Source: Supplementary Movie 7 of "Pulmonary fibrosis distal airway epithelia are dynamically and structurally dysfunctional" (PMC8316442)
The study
The authors grow primary human epithelial cells from the small (distal, under about 2 mm) airways of donors with and without idiopathic pulmonary fibrosis as confluent layers on porous membranes at an air-liquid interface (ALI). They film the layers and test how growth factor receptor (EGFR/ERBB) and YAP signalling relate to the collective behaviour of the cells.

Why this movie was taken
It is the amphiregulin (AREG, an EGFR ligand) condition, in control epithelium from a donor without chronic lung disease, filmed from day 14 to day 16 of ALI. Companion movies show untreated cells and cells given a YAP activator. By the methods, cells were kept in starvation medium for 24 h, treated for 2-4 h, washed and then imaged in fresh medium without ligand. Phase contrast, grey scale, no fluorescent marker; single panel; 20x; one frame every 20 min for 48 h. The red clock appears to read hours:minutes (00:20 to 48:00). Scale bar 100 µm.

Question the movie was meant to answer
Does AREG treatment affect the movement or appearance of the cells in a confluent control layer over 48 h and, if so, how, when and where?

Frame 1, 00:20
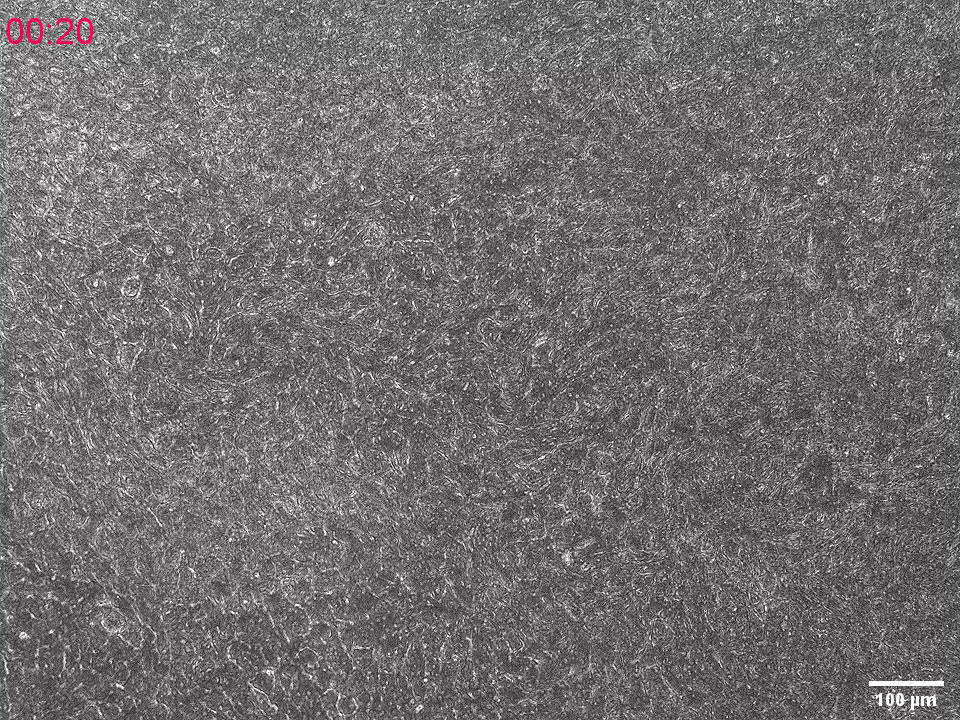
This is a sheet of human small-airway epithelium, grown on a porous membrane with medium below and air above. In such cultures, basal cells hold the membrane, divide and give rise to secretory and ciliated cells, while tight and adherens junctions seal neighbours together. From other work, maturing airway layers usually become jammed: crowding and adhesion stop cells from exchanging neighbours, although they stay alive and can be remobilised by injury or compression. Amphiregulin, normally shed from epithelial membranes, activates EGFR and thus ERK and PI3K signalling, which can loosen this arrest and feed into YAP. Because the ligand was washed out, the experiment asks whether a brief pulse starts movement that outlasts it.

At 00:20 the layer is confluent, with no gap or free edge, so any movement would have to occur collectively within a packed sheet. Slender, phase-bright streaks run parallel in patches and curve between them, suggesting that cells are elongated and locally aligned, though overlapping cells and membrane texture blur single outlines. Longer borders and a few rounded profiles stand out in one corner, perhaps larger or superficial cells. The alignment could reflect motion already under way or simply packing; one frame cannot distinguish them, nor attribute either to AREG.

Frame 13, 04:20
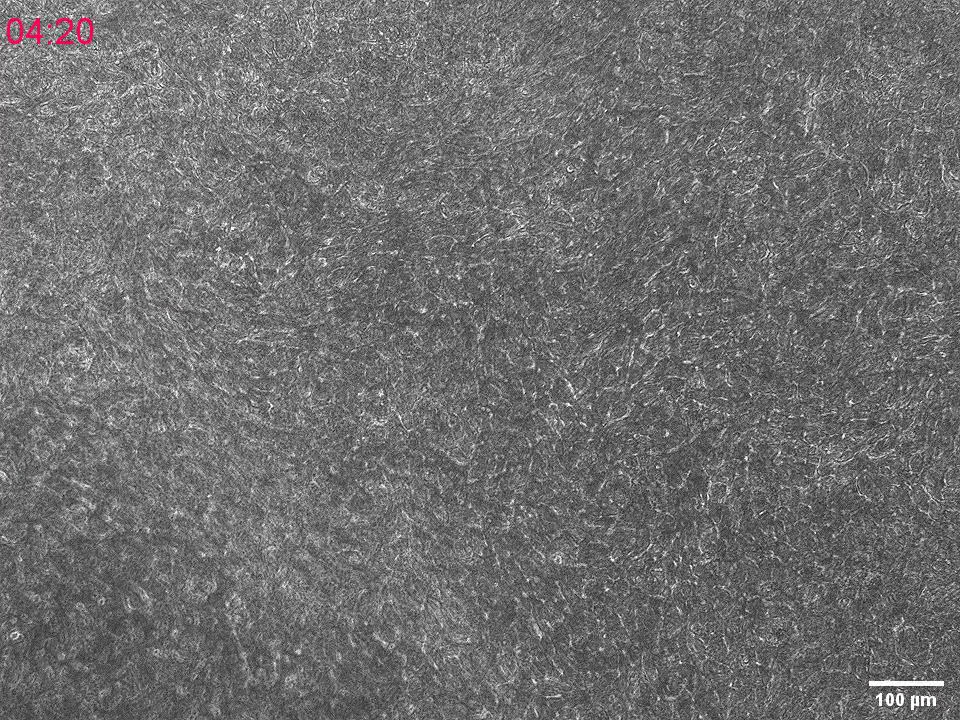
The sheet is already gliding collectively rather than sitting jammed, and it is speeding up. Cells across the whole field travel mostly up and to the right, and their typical speed climbs from about 28 µm/h in the first hour to about 45 µm/h by 04:20. On the lower left they first move almost level toward the centre, then turn upward with the rest. Rounded profiles shift only about 10 µm, so stage drift cannot explain this; they may be debris, anchored cells or marks on the membrane. No gap opens, so junctions probably hold while cells crawl together, with actin-based protrusion and traction coordinated through adhesions. Cells on the right lie roughly along their path but those on the left do not, so elongation alone does not set the heading.

The untreated companion layer shifts only about 5 µm in six hours, so handling or pre-existing mobility is a weaker explanation, though I do not know that donor and handling match. A build-up over hours would fit EGFR-driven gene expression: in starved keratinocytes EGF starts collective flow only after several hours and needs new transcription, and AREG sets bronchial ALI layers flowing too (PMC12866692). No signalling is visible here. The long borders I assigned to one corner fade there and sharpen elsewhere, so they probably follow focus rather than a distinct cell type.

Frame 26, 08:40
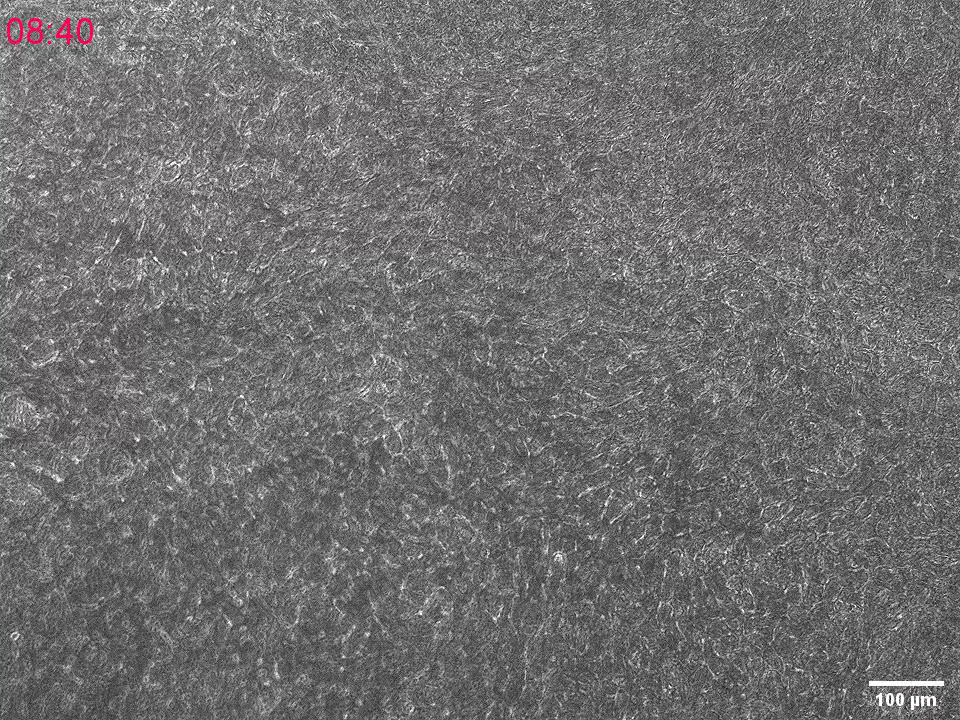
The whole sheet keeps flowing more than eight hours into imaging, and its heading is beginning to swing. Most cells climb at a steady 45 µm/h or so, leaning rightward in the upper half. On the lower left, cells that were heading up and rightward at 04:20 turn to climb up and leftward, so the two sides fan apart as they rise. The rounded profiles hold still, so the layer is moving past stationary objects.

Cells on the left also change orientation. Those at mid-height that sloped down toward the centre at 04:20 come to rise toward it by about 07:20, and remain so at 08:40. They lie well across their upward path, so this is not simply cells pointing where they crawl; they are probably being turned by the pull and shear of neighbours, although arriving cells could also contribute.

The layer stays closed, so junctions probably pass each change of heading along. A direct ERK response to a brief ligand pulse often fades within hours; continued motion could reflect ligand shed by the cells themselves, newly made proteins, or lasting changes in adhesion, none of which is visible here.

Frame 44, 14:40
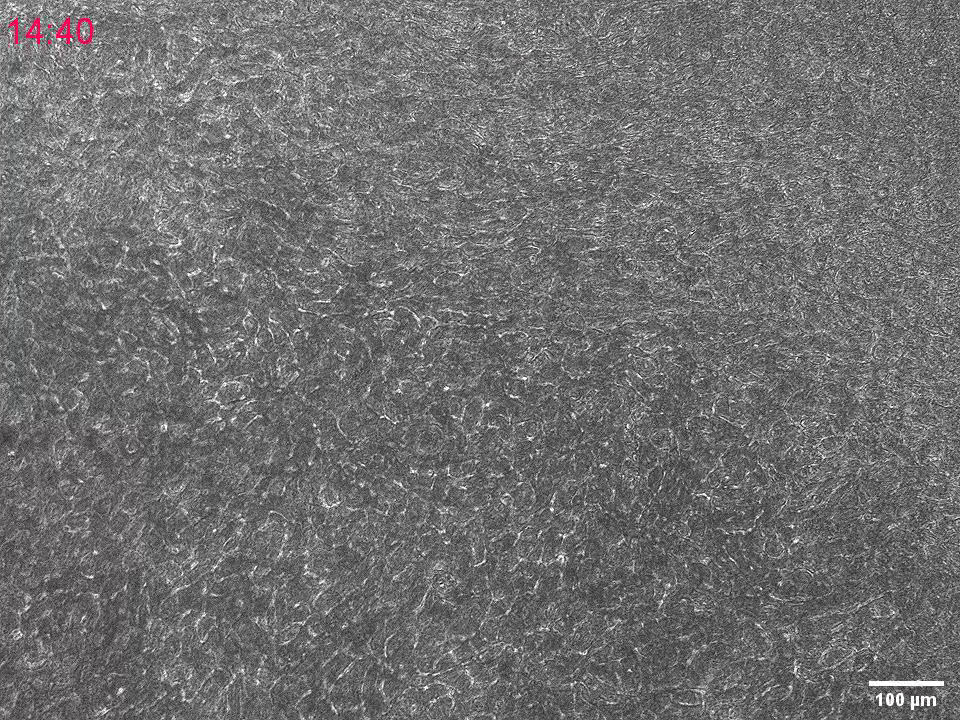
The sheet is still speeding up and has swung onto one common heading. Its cells turn from climbing to moving up and leftward, first on the left and only after about 12:00 on the right, and by 12:20-14:40 nearly the whole field shares that direction at about 60 µm/h. Two clusters on the left that shift together by roughly 60 µm between 12:40 and 13:40 fit this flow. Neighbours are carried along as a pack, probably coupled through adherens junctions. Only the upper right corner lags.

Across the upper middle, the bands that rose toward the centre at 08:40 have given way to cells lying almost level, while upright cells low in the centre are replaced by oblique ones. Because the left turns before the right, the tissue between them is stretched sideways, and the level cells lie along that stretch; neighbours' pull probably elongates them more than their own crawling does.

Rounded profiles stay fixed as cells pass, including one within the moving left-hand region, so this is not stage drift. No gap opens. Such a shared heading resembles the flocking that AREG induces in other airway layers (PMC12866692), and motion this long after washout would fit a self-sustaining state, perhaps through ligand the cells shed themselves.

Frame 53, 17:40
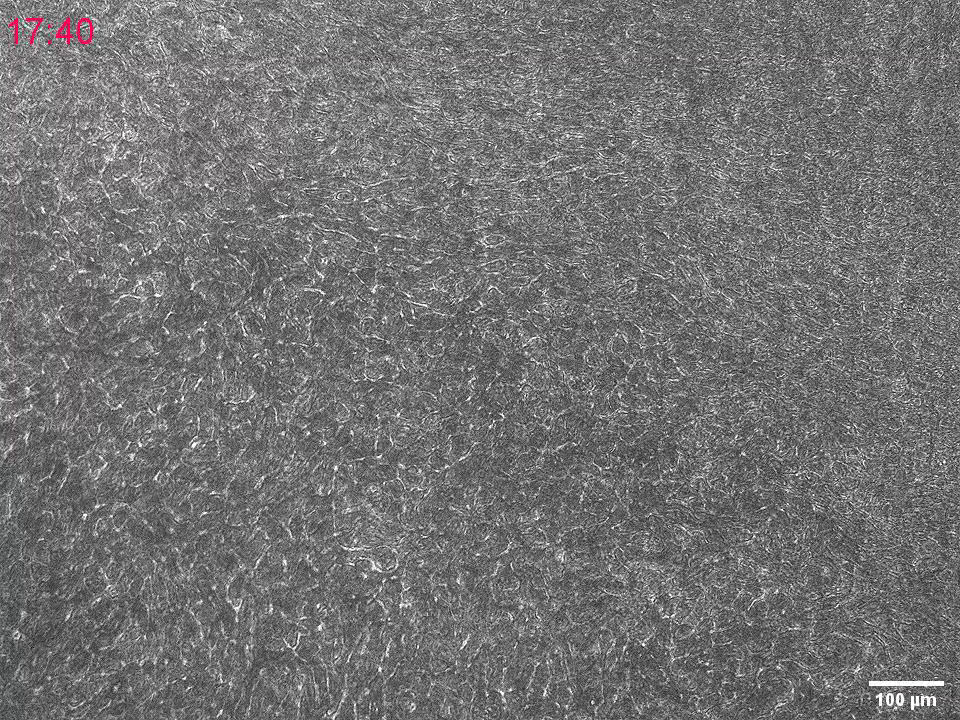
The sheet moves as one coherent stream up and leftward, which strengthens the pack-like motion I described at 14:40. A bright cluster left of centre can be followed, with reasonable confidence, about 180 µm in three hours, and the tissue around it covers a similar distance. The right side flows too, at about 40 µm/h and more nearly level, so cells enter there as others leave on the left. Typical speed eases from about 60 to 50 µm/h, a first hint of slowing, while a rounded profile beside the stream barely shifts.

Alignment does not simply follow the flow. Low on the left of centre, oblique cells have become steeper, yet they still stand about 50° away from their heading. Across the upper middle and right, cells are level or slope down and away, much closer to their path. Pull and shear from neighbours therefore probably shape the left-hand cells as much as their own protrusive crawling does.

No gap opens, so incoming cells balance those leaving. Sustained flow argues against jamming, with ERK activity a plausible but unseen coordinator.

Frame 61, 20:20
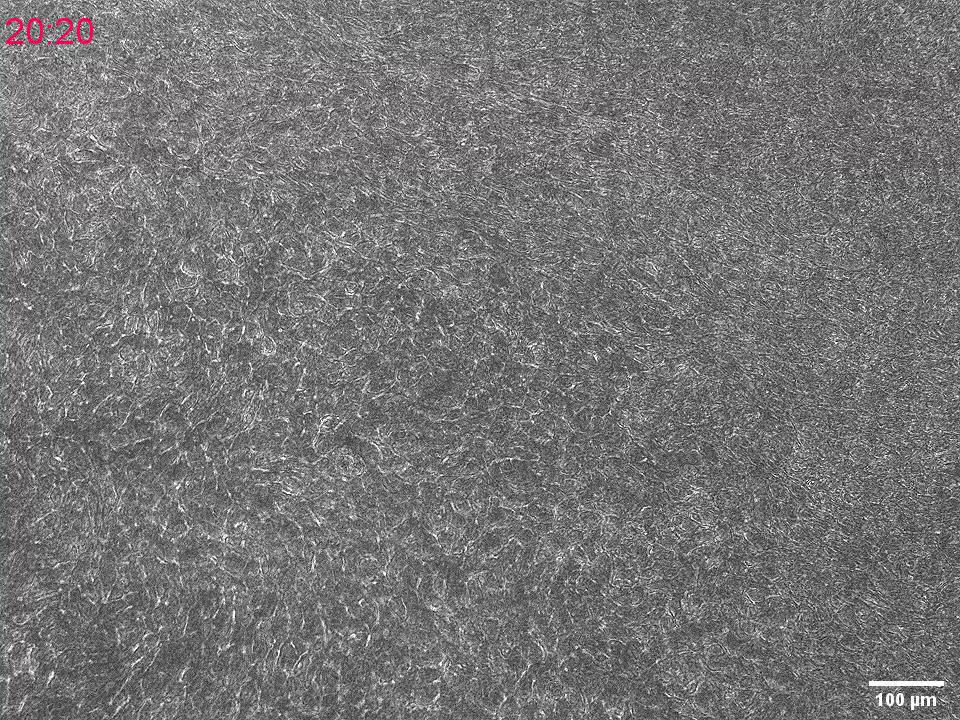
The sheet keeps streaming up and leftward as a coupled pack after 20 hours, but it is now clearly slowing. Typical speed falls from about 50 to about 36 µm/h by 20:20. The part below and left of centre is the fastest: the bright cluster there travels about 150 µm, close to 55 µm/h. Cells on the right move almost level to the left at 30-35 µm/h, so the whole layer shares the flow. A patch of fine upright borders further left drifts the same way, keeping its pattern for over two hours; its cells are probably held together by junctions and carried as a group. A rounded profile near the lower left stays put.

That patch moves obliquely to its own long axis, and cells along the lower left still tilt across the stream. On the right, by contrast, cells lie close to their path. This mix fits cells being shaped by shear and by neighbours' pull as well as by their own crawling.

The slowing could mean that traction is fading after the ligand pulse, or that crowding and adhesion are rising, but the cells have not jammed: neighbours still advance together several cell lengths an hour. Neither ERK nor adhesion is visible here.

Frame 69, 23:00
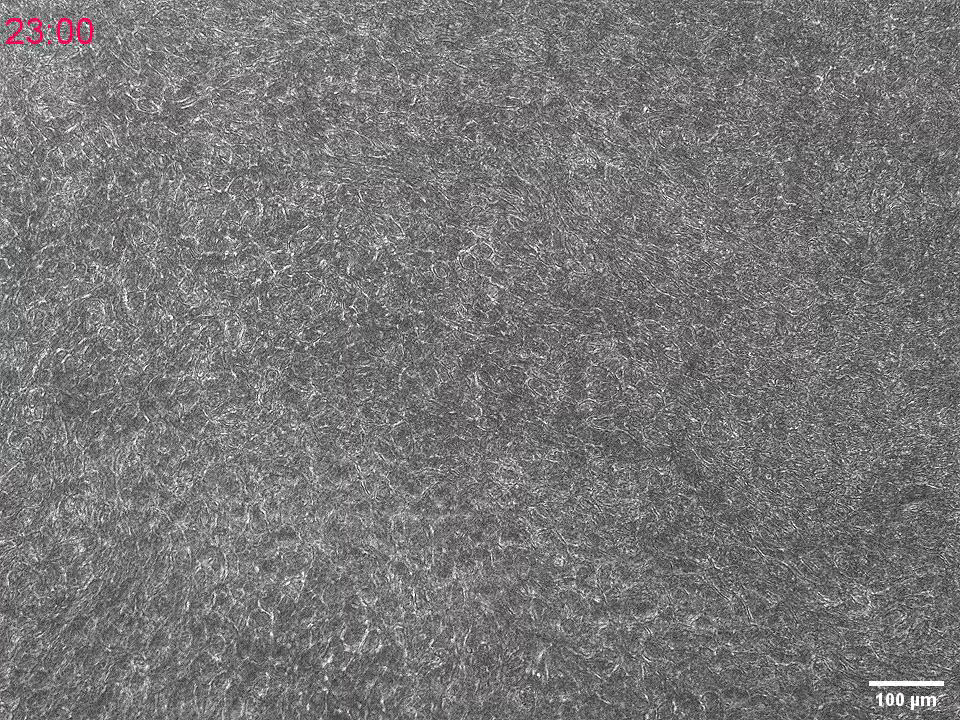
The sheet is still streaming at 23 hours, but slowly: its cells now average about 35 µm/h, a little over half the pace of ten hours earlier. On the left, packs drift up and leftward at only 25-35 µm/h. A patch of fine, upright borders there keeps its texture as it moves, so junctions probably preserve alignment within a pack while its cells crawl. Cells in the middle and on the right are now as fast or faster and move nearly level to the left.

The heading is also tilting. The climb weakens throughout the lower half, and by 23:00 cells on the lower right have stopped climbing altogether. Cells there and across the right lie almost along their path, whereas those along the lower left still stand across it.

The slower pace without any standstill suggests reduced traction or stronger coupling rather than jamming; which of these it is cannot be seen. Long borders fade here as others sharpen near the centre, which fits shifting focus better than changing shape. The sheet stays closed.

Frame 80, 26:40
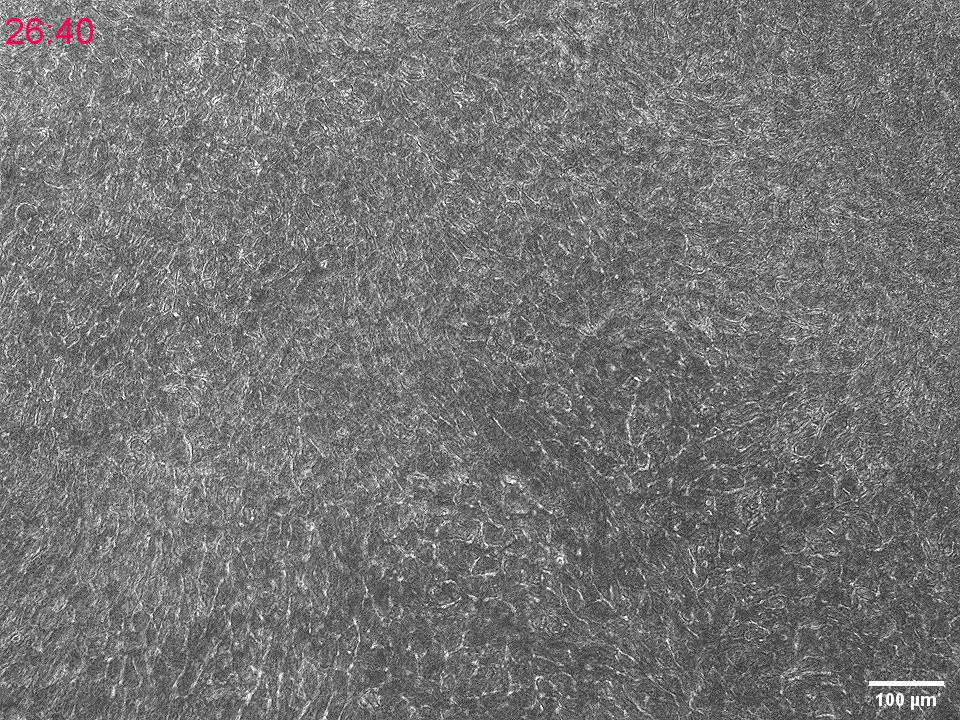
The common heading is breaking up: the sheet is splitting into an upper half that climbs and a lower half that turns down. Cells in the upper half swing from up-and-leftward to almost straight up, at 35-45 µm/h. In the lower centre and right, cells first run level to the left, then from about 24:00 descend, reaching roughly 50-60 µm/h by 26:40. The lower left follows only after about 25:20, so the change of heading passes from one group to the next, probably through junctional pull. A narrow band of oblique cells right of centre is carried roughly 100 µm or more leftward between the two halves, past a rounded profile that stays in place.

The two halves draw apart by about a tenth of their spacing each hour, yet no gap opens. Cells are therefore probably spreading or thinning, with more drawn in from the right or from deeper in the layer. On the left, more cells stand steeply, along this axis of stretch.

From about 24:20, longer, more widely spaced borders appear along the lower edge and reach right of centre by 26:40. Their front climbs while the cells beneath it move left and down, so they are not a population carried in. Stretched, flatter cells could contribute, but so could a change of focus or sheet height.

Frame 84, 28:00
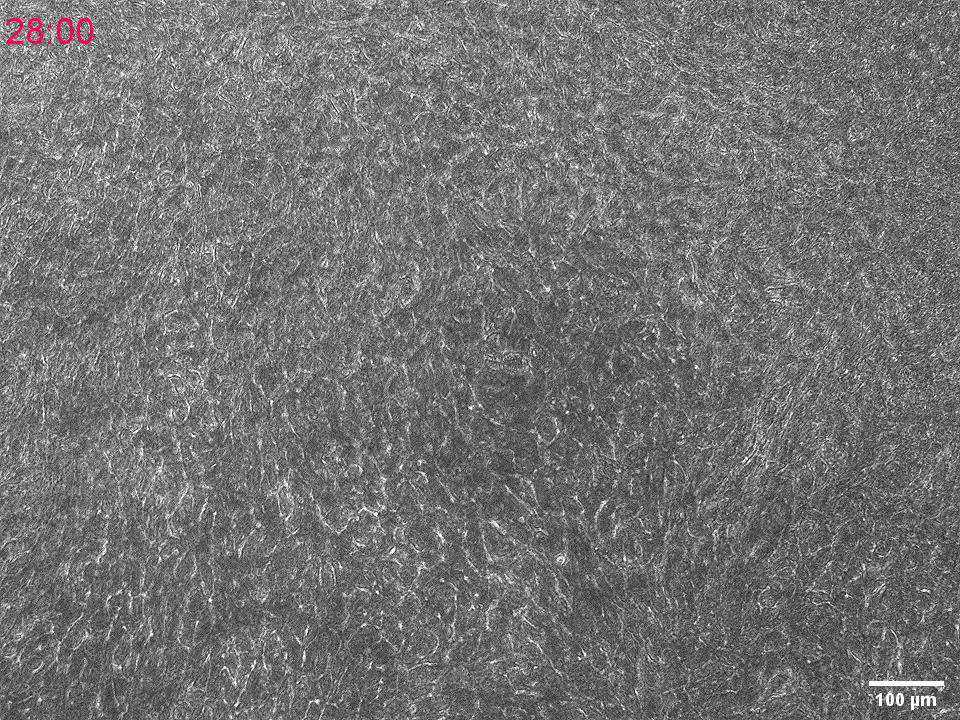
The sheet is now pulling apart along a line at mid-height: cells above it climb at 35-45 µm/h, while those below it descend at about 50 µm/h. A bright cluster left of centre, and border fragments to its right, shift together roughly 40-60 µm downward and slightly left between 27:00 and 28:00, continuing the descent already under way at 26:40. Near the dividing line cells barely move, and on the right cells flow in leftward. A rounded profile just below the centre hardly moves, so this is not stage drift.

The layer as a whole thus has almost no net heading, yet its cells average about 37 µm/h. They have lost a shared direction rather than their traction, as would follow if each pack's polarity is set by its neighbours and two packs now pull opposite ways.

Below the centre, the irregular network of borders gives way to more upright cells, and alignment strengthens across the left. These cells lie along the axis of stretch, so they are probably being elongated by the diverging flow. Long borders weaken on the lower right and become clearer on the lower left, which favours a focus or height change for part of that pattern. The layer stays closed.

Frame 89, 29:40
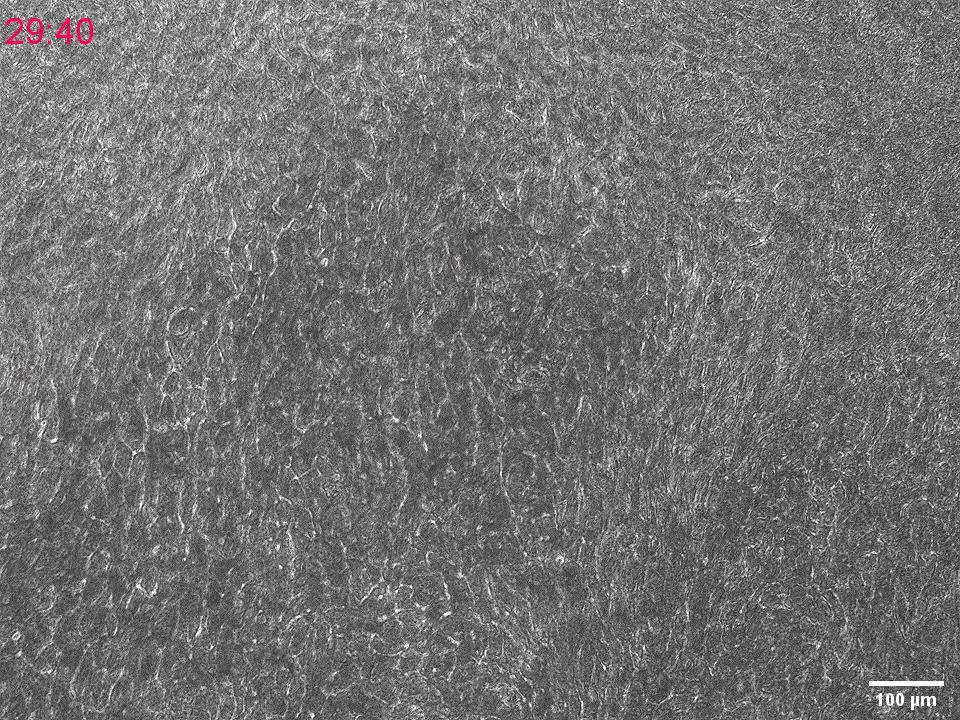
The sheet is at its most divided: packs travel in every direction, so the layer has almost no net motion although its cells still average about 33 µm/h. Low and left of centre, cells keep descending, by up to about 75 µm over this interval or 45 µm/h. Cells on the right climb in the upper half and enter leftward in the lower half. In the upper middle, cells begin to turn away from the left toward the right. Just right of centre and at mid-height on the left they hardly move, and a large ring-like outline there stays almost in place while borders below it descend. The sheet is therefore shearing and stretching rather than sliding as one, and the pattern is not a closed swirl, because the top and bottom do not turn in the same sense.

Through these quiet zones and beyond, cells become nearly upright and much better aligned than a few hours ago. That is the axis along which the halves have been drawn apart, so tissue stretch probably elongates and orders them.

Widely spaced borders now reach the upper centre, opposite to the descending cells on the left, which again favours focus, height or local spreading over cells carried in. The layer stays closed and mobile.

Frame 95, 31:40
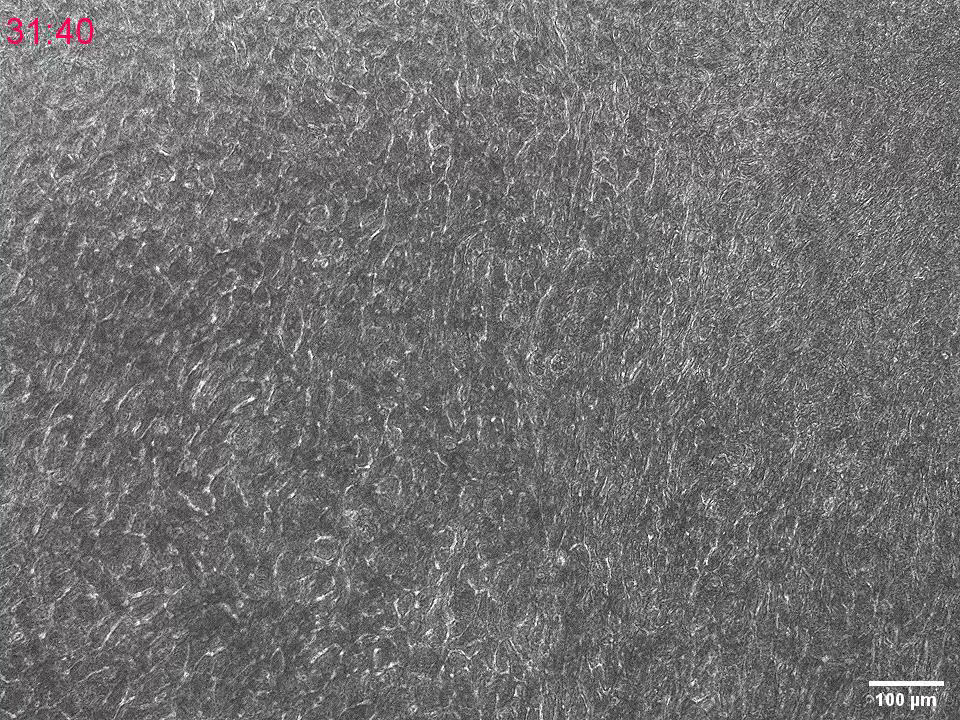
The sheet is reorganising into two opposed streams. Cells on the left, from the upper edge down past mid-height, now run down and toward the centre at about 50 µm/h; a branched group of borders in the upper left follows this path, covering roughly 70 µm down and as far sideways. On the right, cells climb about 100 µm over the same two hours, at about 50 µm/h, in a broad upright band. Between them, just right of centre, neighbours slide past one another. The rounded profiles stay fixed, so these are cell movements.

This shear is strong, yet no gap opens, so cells along the boundary probably exchange neighbours while junctions re-form. The opposed packs may each keep a shared crawling polarity and meet where those polarities conflict.

Alignment differs between the streams. On the right, upright cells lie along their path. On the left, nearly upright cells at 29:40 become oblique by 31:40, rising toward the centre and so lying well across their own descent, most clearly after about 31:00. Turning under shear and replacement by incoming cells could both contribute. The descent along the lower left is meanwhile dying away.

Wide borders now reach the upper left, against the flow of the cells there, again favouring focus or height.

